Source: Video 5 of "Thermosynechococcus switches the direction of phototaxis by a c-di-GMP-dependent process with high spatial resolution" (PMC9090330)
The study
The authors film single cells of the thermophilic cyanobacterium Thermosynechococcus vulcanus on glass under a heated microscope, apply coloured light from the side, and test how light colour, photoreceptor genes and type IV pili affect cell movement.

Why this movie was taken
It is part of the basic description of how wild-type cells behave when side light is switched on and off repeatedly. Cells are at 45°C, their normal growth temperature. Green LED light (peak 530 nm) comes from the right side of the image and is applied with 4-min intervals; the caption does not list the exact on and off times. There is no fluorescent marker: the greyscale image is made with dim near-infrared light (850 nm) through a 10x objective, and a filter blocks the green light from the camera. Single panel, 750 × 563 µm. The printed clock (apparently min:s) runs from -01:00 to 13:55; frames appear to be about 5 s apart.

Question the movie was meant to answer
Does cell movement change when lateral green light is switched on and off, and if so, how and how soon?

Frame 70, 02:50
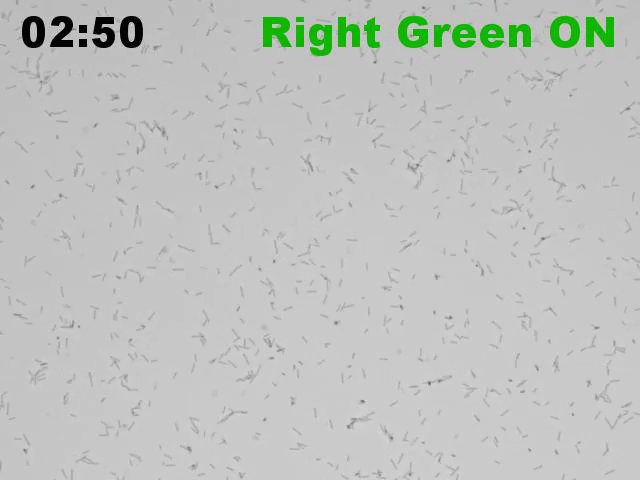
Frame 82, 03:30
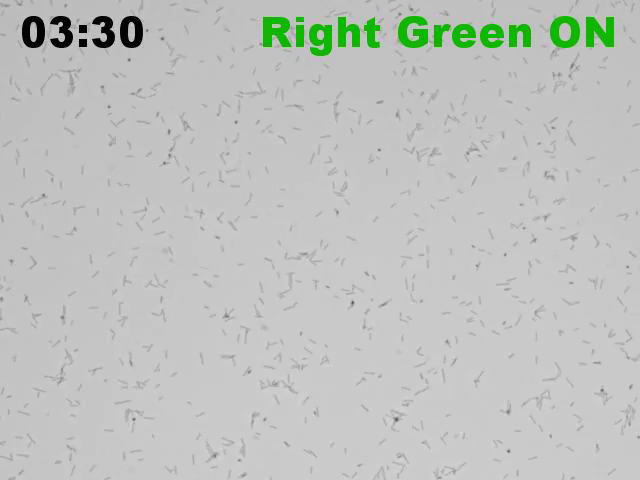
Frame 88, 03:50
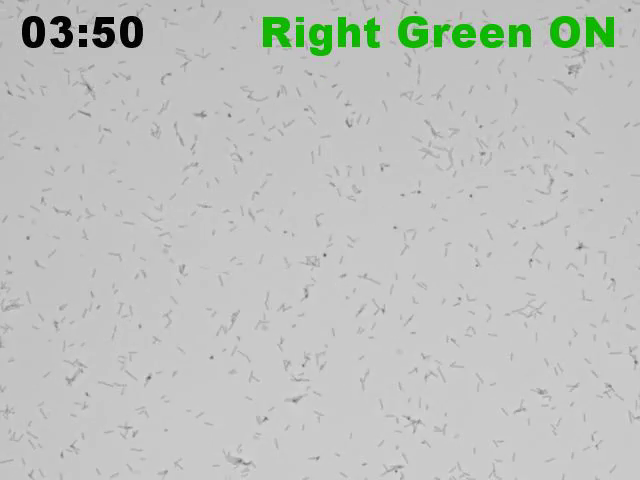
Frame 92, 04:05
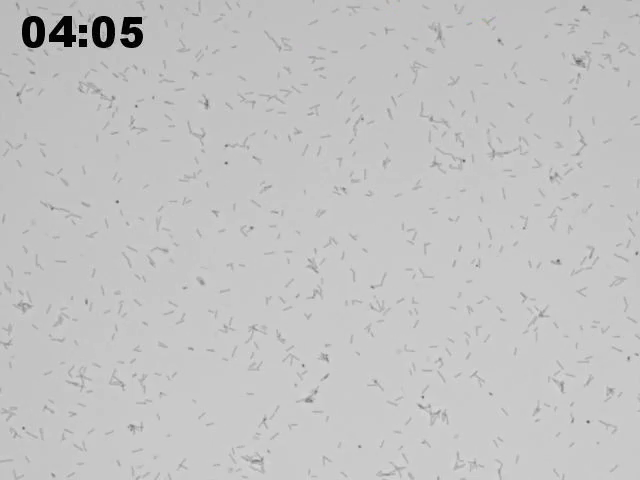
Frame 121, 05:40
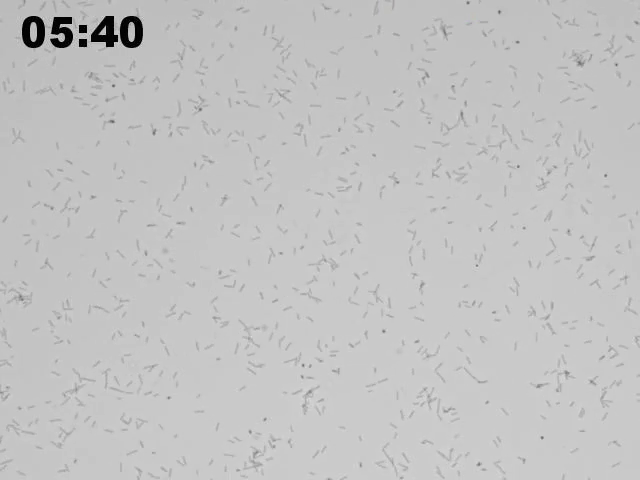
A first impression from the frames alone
Lamp-off triggers a transient near-arrest, then undirected crawling resumes in continued darkness. Cells crawl in the dark before any green light, so darkness alone does not stop them. Yet after each lamp-off they lose heading, keep almost the same layout (clearest 04:20-04:40 and about 12:15-12:55), and later rearrange again without light. This is a response to the light step, not a steady dark state. It could be a brief loss of proton-motive force or ATP until respiration compensates, or an overshoot in second-messenger signalling that turns pili down. The background names only a change with switching and does not predict a lull with recovery.

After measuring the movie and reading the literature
Bacteria nearly freeze briefly when light goes out
When the guiding light was switched off, about four in five of the moving bacteria that could be followed stopped within half a minute, and over the next minute many began wandering again in unbroken darkness.

The cause of this lull is untested: there are no energy measurements, inhibitors, background-light control or ΔsesB movie. What follows separates what is seen from what is guessed.

Seen. These cyanobacteria crawl over glass with type IV pili and head toward green light. In Video 5 the lamp goes off twice. The median step falls halfway within 3-8 s, from 3.4 to 0.9 µm per 5 s at about 30 s, then rises to 1.6-1.8 µm by about 100 s without light. Image correlation, which needs no tracking, gives the same curve. Of followed cells that were moving, 124 of 154 were still in the lull, against 62 of 181 in steady green and 159 of 363 in darkness away from the switch; only 9 of 165 still cells started moving. The lull comes close to the level of ΔpilB mutants, which cannot crawl. Movement is undirected afterwards.

Limits. Recovery is a population shift and stays at about half the lit speed, below the first dark minute. Of cells still in the lull, 127 of 332 moved later, against 87 of 402 in a matched dark control; most did not move in that window.

Repeats. All four other opened movies with a lamp-off show it: wild type after green+blue, wild type after a green, green+blue, green sequence, ΔsesA and ΔsesC. Six of seven events are clear; the second in Video 6, a clumped field, is weak. Over all events 322 of 399 moving cells stopped. Each mutant has one movie.

Inferred. Depth and recovery time are similar in the six clear events despite different starting speeds, although part of the common floor may be tracking noise. This argues against SesA or SesC alone. An energy gap between photosynthesis and respiration fits best (about 50%): Synechococcus ATP dips on darkening and recovers by respiration. A photosystem-redox photophobic signal is a serious rival.

In print. The source paper's kymographs cover these minutes, with traces turning vertical at lamp-off. The passages read discuss the light-on delay and blue switching, not a lull with recovery. Figure 2 supplements 1, 2, 3 and 6 contain no lamp-off. The nearest opened paper reports a roughly 40% speed drop in dark Synechocystis at about 100 s resolution; the transient minimum is what remains new. I judge it real and apparently undescribed, but physiologically unsurprising.

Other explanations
1. Step-down photophobic signal from photosystem II / plastoquinone redox, about 25%. For: photophobotaxis is common in cyanobacteria and DCMU-sensitive (PMC13383048). Not separable here from energy shortage.
2. c-di-GMP or cyanobacteriochrome overshoot, about 20%. For: authors invoke c-di-GMP for a 30-60 s switching delay. Against: lull present in ΔsesA and ΔsesC (1 movie each) and after both green and green+blue. Not excluded: SesB, redundancy, other receptors.
3. Direct fall to a slower dark speed without a minimum: rejected in 6 of 7 events.
4. Chance pauses: rejected for Video 5; 124/154 movers stopped versus 62/181 and 159/363 in controls.
5. Duplicates, drift, focus or tracking artefact, under 1%: two independent measures agree.
6. Lamp heating or convection, about 4%: not measured; recovery without light argues against it.

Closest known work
Nearest: PMC5340875 (opened), Synechocystis: green-off drops bias quickly to zero and cuts speed about 40% in the dark; about 100 s was the minimum interval to quantify bias. Same: loss of direction and speed, unbiased dark motion. Left as new: a minimum near full arrest at about 20-40 s, with partial recovery by about 100 s.
PMC10365998 (opened), Synechococcus: ATP dips on darkening and recovers by respiration; no motility.
PMC13383048 (opened): photophobotaxis in many species, DCMU-sensitive; in Phormidium lacuna light-to-dark can change direction; no transient stop in passages read.
PMC9090330 (source, opened): plots the movie, lull not described in passages read.
PMC8609350 (opened): no matching passage.
PMC12286601, PMC11499643: search results only. Nakane & Nishizaka 2017 and older photobiology papers: not opened.

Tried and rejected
Duplicate frames: evenly spaced, removed. Mislinking: simulation and unrelated-frame null show it compresses fast steps but does not create the dip. Chance pausing: same-cell controls. Drift or focus: not supported. Upright-cell fraction: falls slightly and noisily, no claim. 'Nearly all cells stop': narrowed, since 77/399 movers kept moving. 'Each cell stops, then restarts': not supported as stated, since only 343/985 still cells moved in the later window. SesA- or SesC-specific effect: not supported. Eight title/abstract searches found no report of the lull. Not done: ΔsesB (Video 10), because the five-movie limit was used.

